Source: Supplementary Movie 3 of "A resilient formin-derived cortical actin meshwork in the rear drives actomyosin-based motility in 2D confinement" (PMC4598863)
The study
The authors ask which actin assembly factors contribute to the cell cortex of migrating Dictyostelium amoebae, and test what the formin ForA does there using knockout cells, GFP fusions, biochemistry and migration assays.

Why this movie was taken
It is part of the basic description of where active ForA is found in living cells. A growth-phase forA-null cell expressing GFP-ForAΔDAD (a constitutively active ForA lacking its C-terminal autoinhibitory domain) migrates randomly, without confinement, in buffer on a glass-bottom dish. Confocal imaging, 488 nm excitation. Left panel: GFP fluorescence in pseudo-colour (dark blue background; green to red appears to mean rising intensity). Right panel: the same field in greyscale transmitted light (probably pseudo-phase contrast; the caption does not name this panel). The authors use a white arrowhead to mark a site of interest. The printed clock is min:s, from 00:00 to 07:37; 65 frames, so about 7 s apart on average. Scale bar 10 µm.

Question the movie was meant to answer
Where is active ForA in a moving cell, and how does its distribution relate to changes in cell shape over time?

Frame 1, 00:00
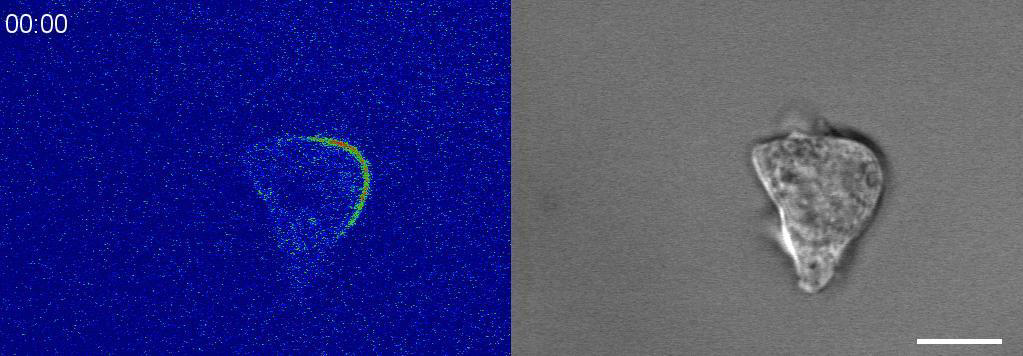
A Dictyostelium amoeba crawls by pushing out actin-rich protrusions, mostly through Arp2/3-driven branched networks, while myosin II contracts the cortex at its sides and rear. The cortex, a thin actin layer under the membrane, must resist the internal pressure this contraction generates. Formins nucleate and elongate unbranched filaments, which could strengthen that layer. ForA is normally held inactive when its C-terminal DAD binds its own N-terminal region; without the DAD, this fusion stays active, and the forA-null background leaves no native protein to compete with it. The movie therefore asks where active ForA settles as the cell changes shape.

Active ForA is already strongly polarized: GFP-ForAΔDAD forms a thin, continuous crescent along one broad, convex side, while the cytoplasm, the opposite flank and the narrow end show little above noise. Being constitutively active is thus not enough to place it all around the cortex; some local membrane or cortical cue probably recruits or retains it. The crescent borders a smooth contour, whereas blurred projections, perhaps out-of-focus pseudopods, emerge from the largely unlabelled flank and near the crescent's fading upper end. This would suit a retracting or stable cortex, but a single frame cannot show which side leads. The cell's displacement must decide whether ForA marks front or rear.

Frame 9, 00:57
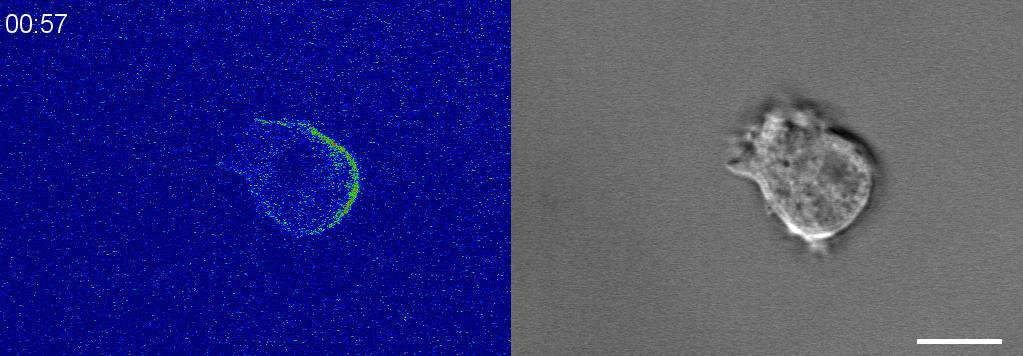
The amoeba is establishing a front, and active ForA lies opposite it. The narrow end shortens, mostly within the first 20–30 s, while ruffled pseudopods build up on the far, ForA-poor flank, probably driven by Arp2/3. The body rounds up and shifts toward them, and the crescent-bearing side draws in by about 1 µm. This supports ForA marking the rear and flank.

The narrow end lacked ForA at the start, so it was perhaps an abandoned pseudopod rather than an established tail. As it was absorbed, GFP-ForAΔDAD spread weakly along the smooth contour left behind, extending the crescent around the base. Its brightest stretch meanwhile faded to about half by 00:43, then partly recovered by 00:57. Redistribution of a limited pool or a focus change could explain this. A faint strand also reaches toward the ruffles, so the boundary with the front is not sharp.

A clear vesicle beside the ForA-lined cortex persists through 00:35 and is gone by 00:43, possibly a contractile vacuole that discharged. ForA is dimmest in the same frame, however, so the vesicle may simply have left focus.

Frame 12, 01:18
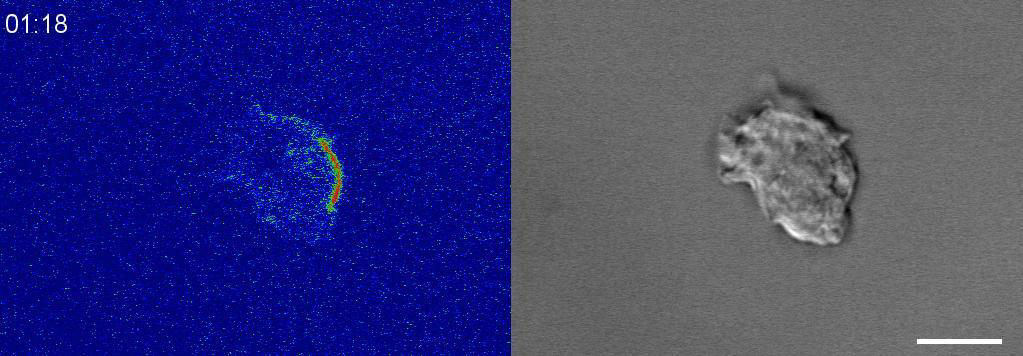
The amoeba is confining active ForA to a shorter, denser stretch of its retracting flank as new protrusions form beside it. By 01:04, GFP-ForAΔDAD has thinned at the base, where small spiky projections are growing. By 01:18 these have given way to a blunt, ForA-poor lobe, and the remaining crescent ends sharply just above it. A small spike also appears near the upper limit of the bright arc, beyond which only weak signal remains. The cortex between them stays smooth, flattens and moves inward about 2 µm, strengthening the case that ForA marks the retracting cortex.

ForA may suppress protrusion where it accumulates, or protrusive signalling may displace it; a stub was already present at the base at 00:57, so the order is unresolved. Shortening with brightening fits a limited pool concentrating, perhaps helped by cortical contraction, though focus could contribute. The earlier spread around the base was therefore transient.

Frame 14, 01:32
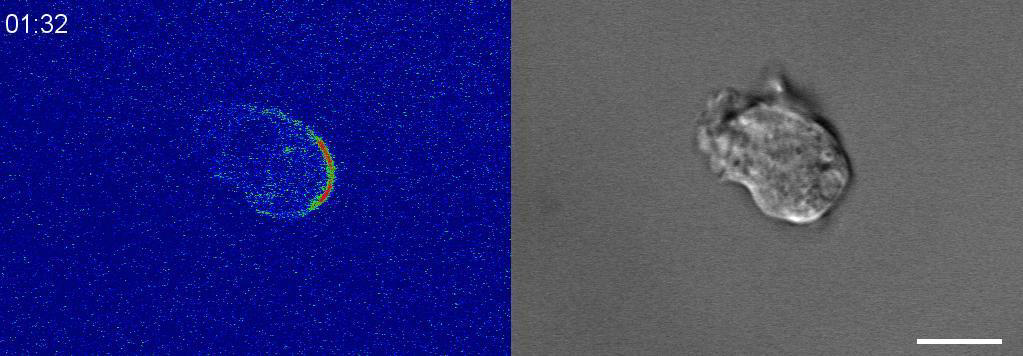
The amoeba abandons the ForA-poor basal lobe and restores a smooth, rounded rear. The lobe loses its rough tip by 01:25, and its edge has drawn in nearly 3 µm by 01:32, while the opposite ruffled front advances about 2.5 µm. The small spike near the bright arc's upper limit is also absorbed, so protrusion becomes more confined to the front.

GFP-ForAΔDAD follows this reshaping: its sharp lower boundary softens by 01:25, and by 01:32 a weaker arc continues around the base. Smoothing is already under way when cortical ForA there is barely detectable, so active ForA probably loads onto cortex as protrusive activity subsides, then may help stabilize it. At 7 s sampling, this order remains tentative. The repeated basal spread suggests reversible exchange between protrusive and ForA-lined states.

A round vesicle becomes distinct beside the rear cortex, where the earlier one vanished, making a refilling contractile vacuole more plausible.

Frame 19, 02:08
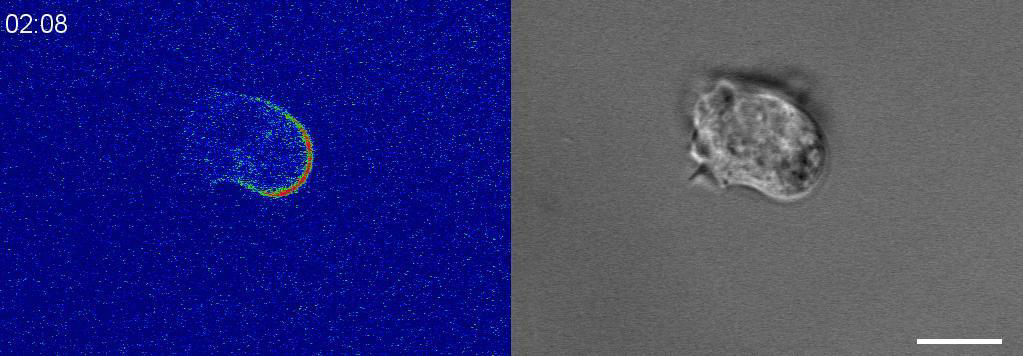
The amoeba consolidates a single ForA-lined rear and draws it forward. The basal cortex, which bore a lobe at 01:18, joins the strongest GFP-ForAΔDAD signal by 01:47, and the bright band, now about 13 µm long instead of 10, holds as a smooth cap while the rear advances nearly 3 µm, fastest in the first 15–20 s. Retraction and ForA accumulation thus overlap. The longer band, with no obvious loss on the flank, argues against simple redistribution within the crescent; probably more ForA is recruited, though focus could contribute.

The front remains ForA-poor and changeable. It advances until 01:47–01:54, then slips back by about 1 µm; a rounded lobe with a clear interior at its lower side, possibly a macropinocytic cup or folded pseudopod, collapses into pointed projections by 02:01–02:08. ForA fades along the concave flank toward them.

Two vesicles lie beside the rear cortex at 01:40–01:47. The larger, nearly 3 µm across, is gone by 01:54, about 70 s after the earlier loss, while the rear cortex stays in view; this strengthens the case for contractile-vacuole discharge. A small ring is visible there by 02:01, so more than one vesicle is probably involved.

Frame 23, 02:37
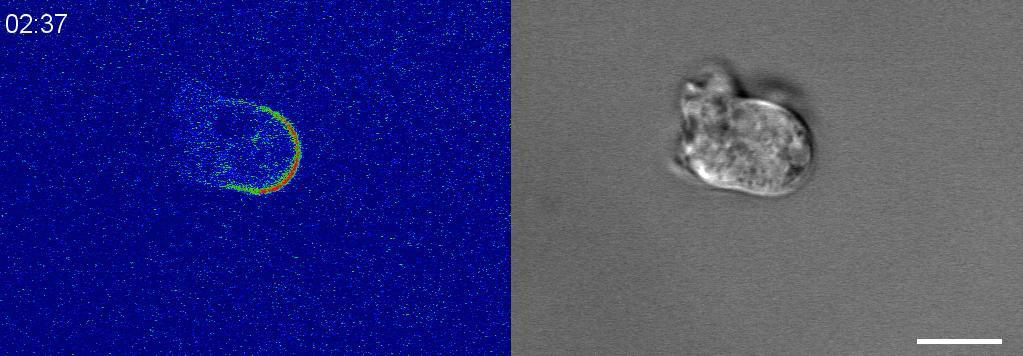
The amoeba redirects its front while keeping the same ForA-lined rear. The pointed projections at the front's lower side persist at 02:15 but are largely absorbed by 02:23, and the concave flank behind them nearly straightens by 02:37. Meanwhile a lobe grows at the opposite corner of the front and becomes distinct and ruffled by 02:30, suggesting that protrusive activity, probably Arp2/3-driven, shifts between competing sites.

GFP-ForAΔDAD stays off the new lobe except for faint haze. Its cortical line fades toward the notch between lobe and smooth body, so the shape boundary roughly matches the edge of the ForA domain. The strong arc extends somewhat farther up the flank, becoming more symmetric around the rear, which advances steadily by about 1.5 µm. ForA therefore need not reset with each pseudopod; a longer-lived rear identity, perhaps coupled to contractile cortex, probably retains it.

The small vesicle beside the rear cortex is sharpest at 02:15 and loses its clear ring by 02:23, but a pale disc slightly larger than that ring occupies the same place by 02:37. It probably blurred or swelled there rather than discharging, which would suit a contractile vacuole still filling.

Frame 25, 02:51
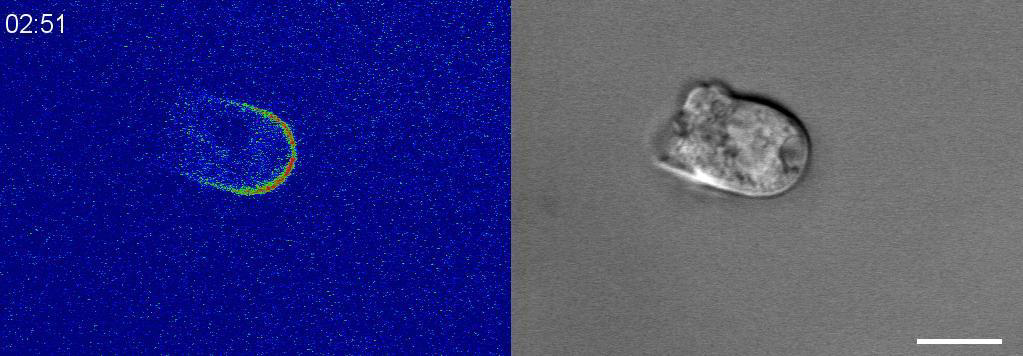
The amoeba's front swings back: the lobe that took over at 02:37 loses ground while protrusion resumes at the opposite corner. The lobe's soft tip draws in by about 2 µm by 02:44, and the rest compacts into a blunt knob. Over the same 14 s, a thin, pointed sheet at the other corner extends about 2 µm and its flank pulls straight. The redirection I described was therefore brief; competing pseudopods probably share limited actin machinery or signalling, although membrane tension could also couple them.

GFP-ForAΔDAD keeps its rear cap, which advances only about 0.5 µm. By 02:51 a weak cortical line continues along the straightened flank toward the new sheet, while the sheet itself shows little signal. ForA may load onto flank cortex as it smooths, even close to an active front, but focus could contribute.

A clear vacuole roughly 3 µm across is now distinct against the rear cortex, consistent with contractile-vacuole refilling.

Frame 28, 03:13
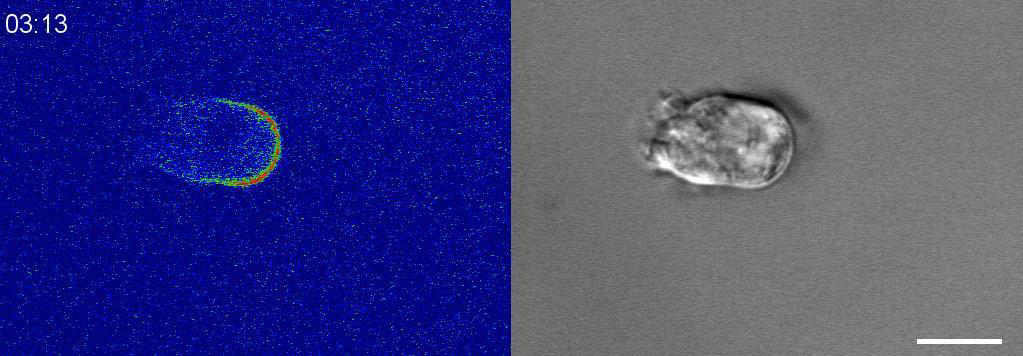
The amoeba draws its body into a narrower, straighter shape behind a broken-up front. The knob left from the failed lobe flattens steadily into the flank, while the thin sheet at the opposite corner thickens into a blunt pseudopod by 02:58. A second small ruffle appears ahead of the old knob by 03:05, and both protrusions carry fine, spiky edges by 03:13. The front edge gains only about 1 µm, mostly in the last few seconds, whereas the rear advances steadily by nearly 2 µm.

GFP-ForAΔDAD keeps its strong rear cap as this cortex retracts, but its upper arm still fades near the former knob although that surface is now smooth. Smoothing therefore does not need much ForA, and ForA loading probably lags or requires a further cue.

The rear vacuole rounds up at 02:58 and is gone by 03:05, while the rear cortex beside it stays sharp, so contractile-vacuole discharge is more likely than a focus change. The loss comes about 70 s after that at 01:54, much like the interval before it, but two intervals are too few to establish a rhythm.

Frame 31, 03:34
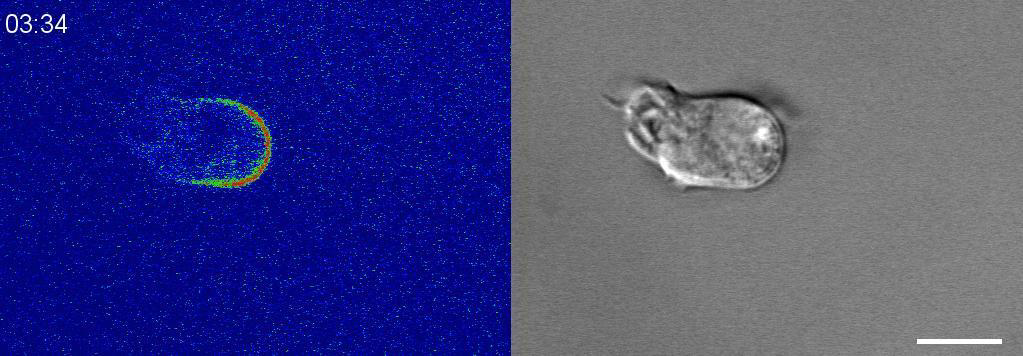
The amoeba rebuilds its broken-up front into one larger, folded protrusion, while the ForA-lined rear follows more slowly. The spiky edges at 03:20 give way by 03:27 to a curved sheet, and by 03:34 nested folds surround clear spaces, suggesting ruffles or macropinocytic cups, probably Arp2/3-driven. The front gains about 2.5 µm and sends out a thin, filopodium-like spike, whereas the rear advances only about 1 µm, so the cell lengthens and a shallow waist forms behind the front.

GFP-ForAΔDAD remains strongest on the smooth rear, with only haze in the folds. Its weak upper arm now reaches farther along the flank, toward the waist. This supports delayed loading onto cortex that has already smoothed. The lower arm ends just short of a small new projection, keeping ForA and protrusion adjacent but separate.

A vacuole beside the rear cortex is distinct at 03:27 and gone by 03:34, only about 30 s after the last loss. Discharge is therefore irregular, or several vacuoles take turns at this site.

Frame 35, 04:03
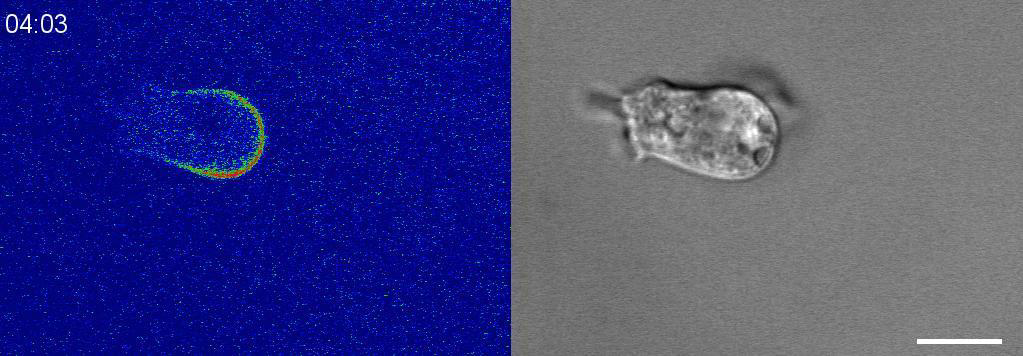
The amoeba dismantles its folded front without yet replacing it, while a new projection shows itself out of focus over its ForA-lined rear. By 03:48 the front's folds open into pointed horns around a concave edge, perhaps a macropinocytic cup seen in section. The horns shorten by 03:55, leaving a blunt edge with a small foot and an out-of-focus extension by 04:03. The in-focus front makes no net gain and the rear advances only about 0.7 µm, so pulling by the front, as well as rear contraction, probably sets the pace.

At the rear's upper corner, a faint blur present since about 03:13 has become an arc-shaped, out-of-focus projection by 04:03. The cortex beside it is still smooth and carries an unbroken ForA line, so protrusion out of the focal plane need not clear ForA within it.

The lower flank absorbs its small projection by 03:48 and draws in about 1 µm. GFP-ForAΔDAD then extends weakly along this smoothed flank toward the foot, again consistent with loading after protrusion subsides. The strongest signal shifts to the lower rear as the upper arc dims, suggesting redistribution within a persistent rear domain, though focus could contribute.

A vacuole enlarges beside the rear cortex from 03:55, with a second clear space nearby at 04:03; this favours several vacuoles over one regular cycle.

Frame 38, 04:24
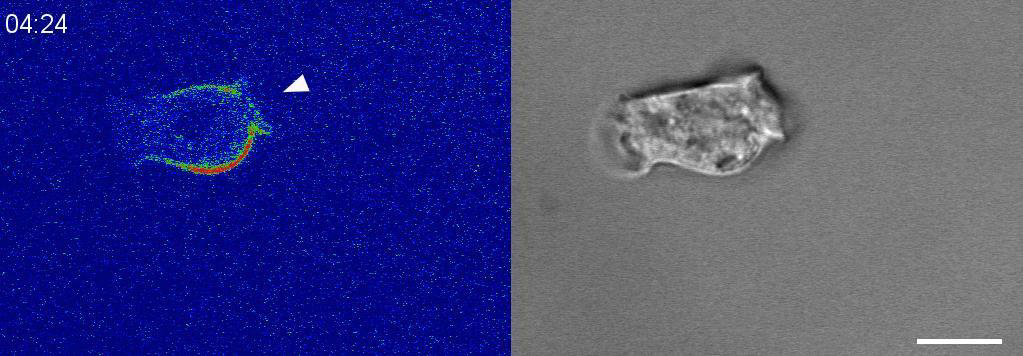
The amoeba opens a second protrusive zone within its ForA-lined rear, so the rear identity that outlasted several pseudopods can be overridden locally. At 04:17 the arrowheaded cortex is still smooth and lined by GFP-ForAΔDAD, no dimmer overall than at 04:10, although the out-of-focus projection beside it is sharpening and already reaches beyond the rear contour. By 04:24 a broad, two-pointed protrusion occupies this site, its upper corner about 2.5–3 µm beyond the former contour, and the crescent is broken into a weak upper arm and a strong lower arc, with scattered signal between.

The protrusion began out of plane, so part of its abruptness may reflect entry into focus. Arp2/3-promoting signals may displace ForA, or local ForA loss may weaken the cortex. In this plane no ForA loss precedes the projection, which leans toward displacement, but loss above the plane and 7 s sampling leave the order open. Signal persists at the lower point, perhaps not yet cleared. The lower arc brightens slightly, consistent with redistribution.

The original front also remains active: its foot grows into a curled lobe, so the cell now protrudes at both ends.

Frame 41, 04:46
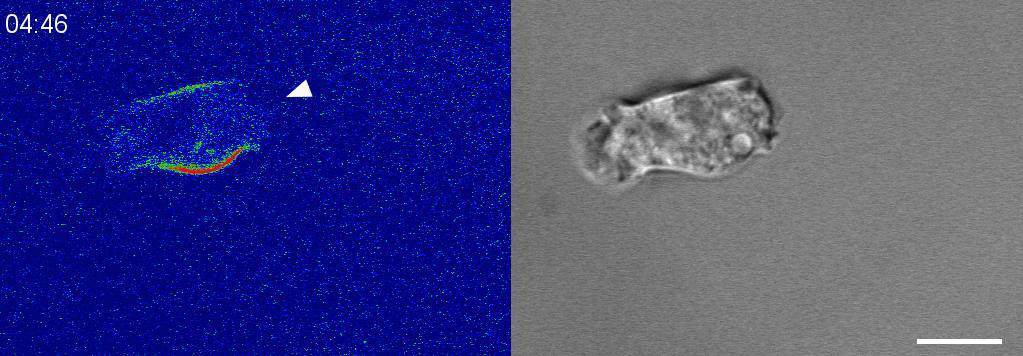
The amoeba completes its switch to two ForA-poor ends, with active ForA now left only on the flanks. GFP-ForAΔDAD across the new protrusive end, scattered at 04:24, falls to haze by 04:31, then stays low. This final clearance follows visible protrusion, favouring displacement by protrusive signalling, though ForA loss could still have triggered the first bulge. The end gains no net ground; its points become a blunt, ruffled edge with a brief thin spike at 04:38. Clearing ForA may therefore permit protrusion without ensuring advance.

The lower corner shifts along the rear, and the strong arc's upper limit retreats with it by 2–3 µm as the cortex there flattens inward. Weak signal remains at that corner. The original front gains about 2 µm, stretching the cell.

One vacuole beside the ForA-lined cortex swells from a slit until 04:38 and is gone by 04:46, while its neighbour persists in focus and enlarges: strong support for several vacuoles, and probable discharge of one.

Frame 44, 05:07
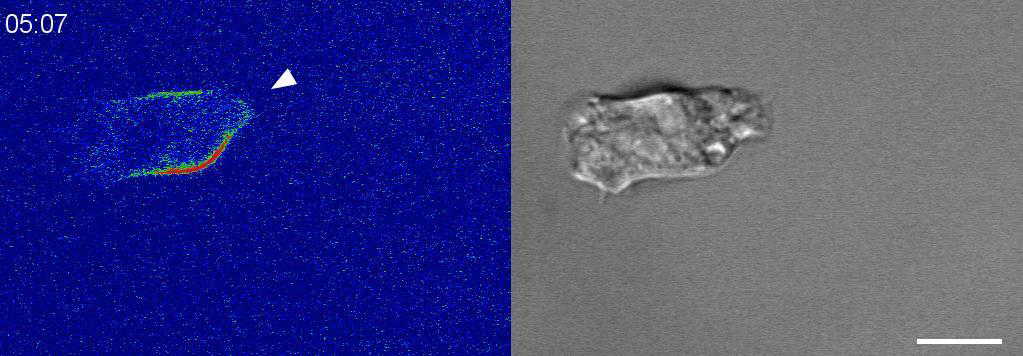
The amoeba begins to resolve its two-ended state: the original front keeps going while the second, arrowheaded end falters and starts to regain active ForA. The second end pushes out slightly until 04:53 and bulges toward the upper flank at 05:00. It then narrows and draws back about 1 µm, as the original front reshapes its folds into a broader edge with a thin spike and gains about 1.5 µm.

GFP-ForAΔDAD re-enters from the lower flank. Its strong arc climbs the obliquely retracting cortex, and by 05:07 weaker signal reaches the tip, where the edge is still ruffled. Reloading can therefore begin before smoothing is complete, refining my earlier view that it lags. The upper arm meanwhile loses about 2 µm beside the bulge, so ForA gains and losses follow local protrusion, probably through opposing signals.

The remaining vacuole is gone by 04:53, by discharge or focus; another vesicle appears beside the ForA-lined cortex by 05:07.

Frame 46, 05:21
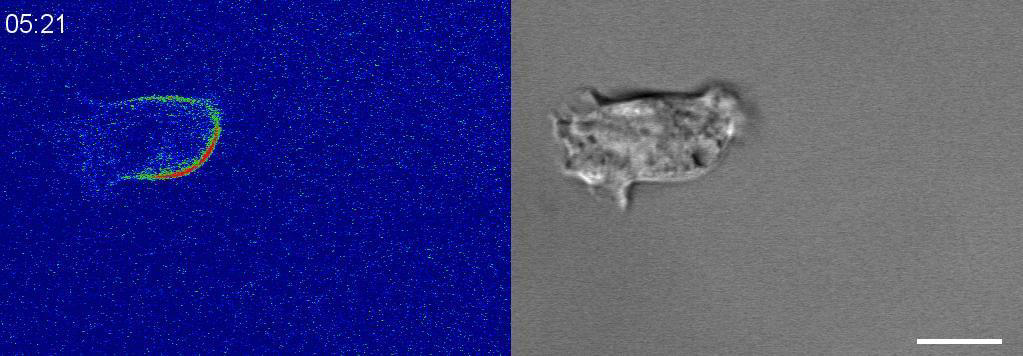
The amoeba settles its two-ended state: the second protrusion collapses in the imaged plane, and active ForA again caps a single rear. There the tip draws in about 3 µm by 05:14 and less than 1 µm more by 05:21. GFP-ForAΔDAD strengthens over the same steps, joining both flank arms into an almost continuous, rounded arc. Weak signal had reached the tip before this fast phase, so ForA loading is not simply a result of completed retraction. ForA may stabilize the returning cortex, while myosin II probably supplies the pull. The join is weakest at the upper corner, where a blurred remnant of the protrusion persists, probably out of plane, so withdrawal is not complete.

The original front gains about 1.3 µm and grows a small lobe at its upper corner, while its lower foot narrows into a spike about 2 µm long. ForA's lower arm fades just short of this spike, keeping the two domains adjacent. The vesicle beside the rear cortex persists, so retraction has not visibly emptied it.

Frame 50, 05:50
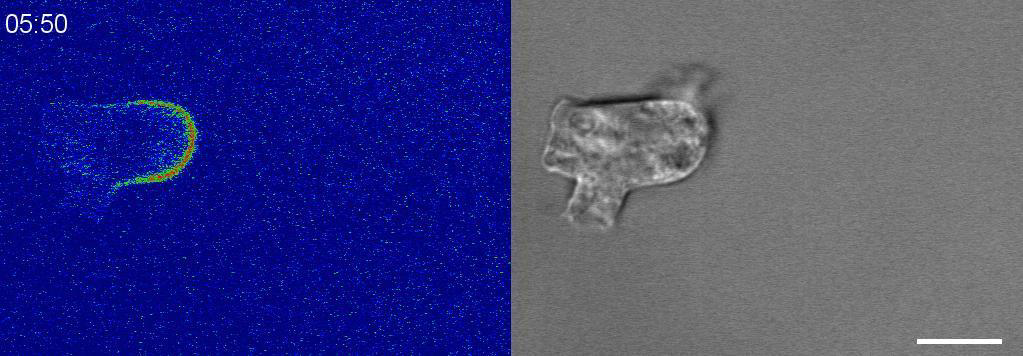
The amoeba turns its front while active ForA settles into a more even rear cap. The spike at the lower side of the front becomes the edge of a thin web by 05:28, which then thickens into a blunt, two-pointed pseudopod about 5 µm long by 05:50, probably as Arp2/3 networks fill in behind the spike. The original front edge gains only about 1 µm, while the rear advances steadily by nearly 3 µm, so the main body shortens.

GFP-ForAΔDAD fills the formerly weak upper corner, roughly tripling there, as its lower peak dims slightly, suggesting redistribution around the cap. Its lower arm stops at the new pseudopod's base. On the opposite flank, the front's small upper lobe is absorbed, and a weak ForA line reaches along the straightened edge by 05:50, again consistent with loading after protrusion subsides.

The blurred remnant of the second protrusion persists at the upper rear corner and lengthens, probably out of plane, beside ForA-lined cortex that fills in and stays smooth beneath it.

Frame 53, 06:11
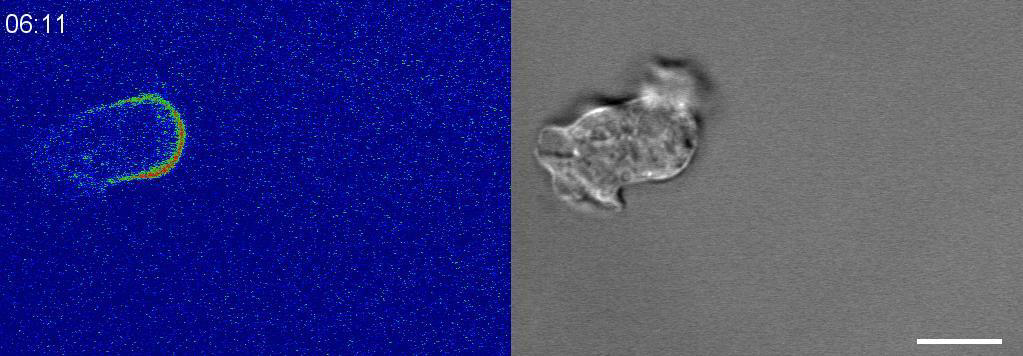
The amoeba merges its two competing pseudopods into one front, reducing the turn I described at 05:50. The gap between them narrows to a notch edged with fine points by 05:57 and is bridged by 06:04, while the front's square upper corner rounds off and the lower pseudopod's tip draws back about 2 µm. The bridge encloses a granule-poor compartment that swells by 06:11. Folding pseudopods could have trapped medium there as a macropinocytic cup, but a clear lamella or bleb is also possible. Front and rear each advance only about 1 µm.

GFP-ForAΔDAD keeps its rear cap, strongest at the lower rear, and its weak upper arm follows the newly sloping flank. The lower arm still stops at the pseudopod's base.

The blurred extension at the upper rear corner broadens and sharpens. The ForA-lined cortex beneath it bulges slightly and looks dimmer but remains unbroken, so out-of-plane protrusion can apparently proceed nearby before ForA clears in this plane.

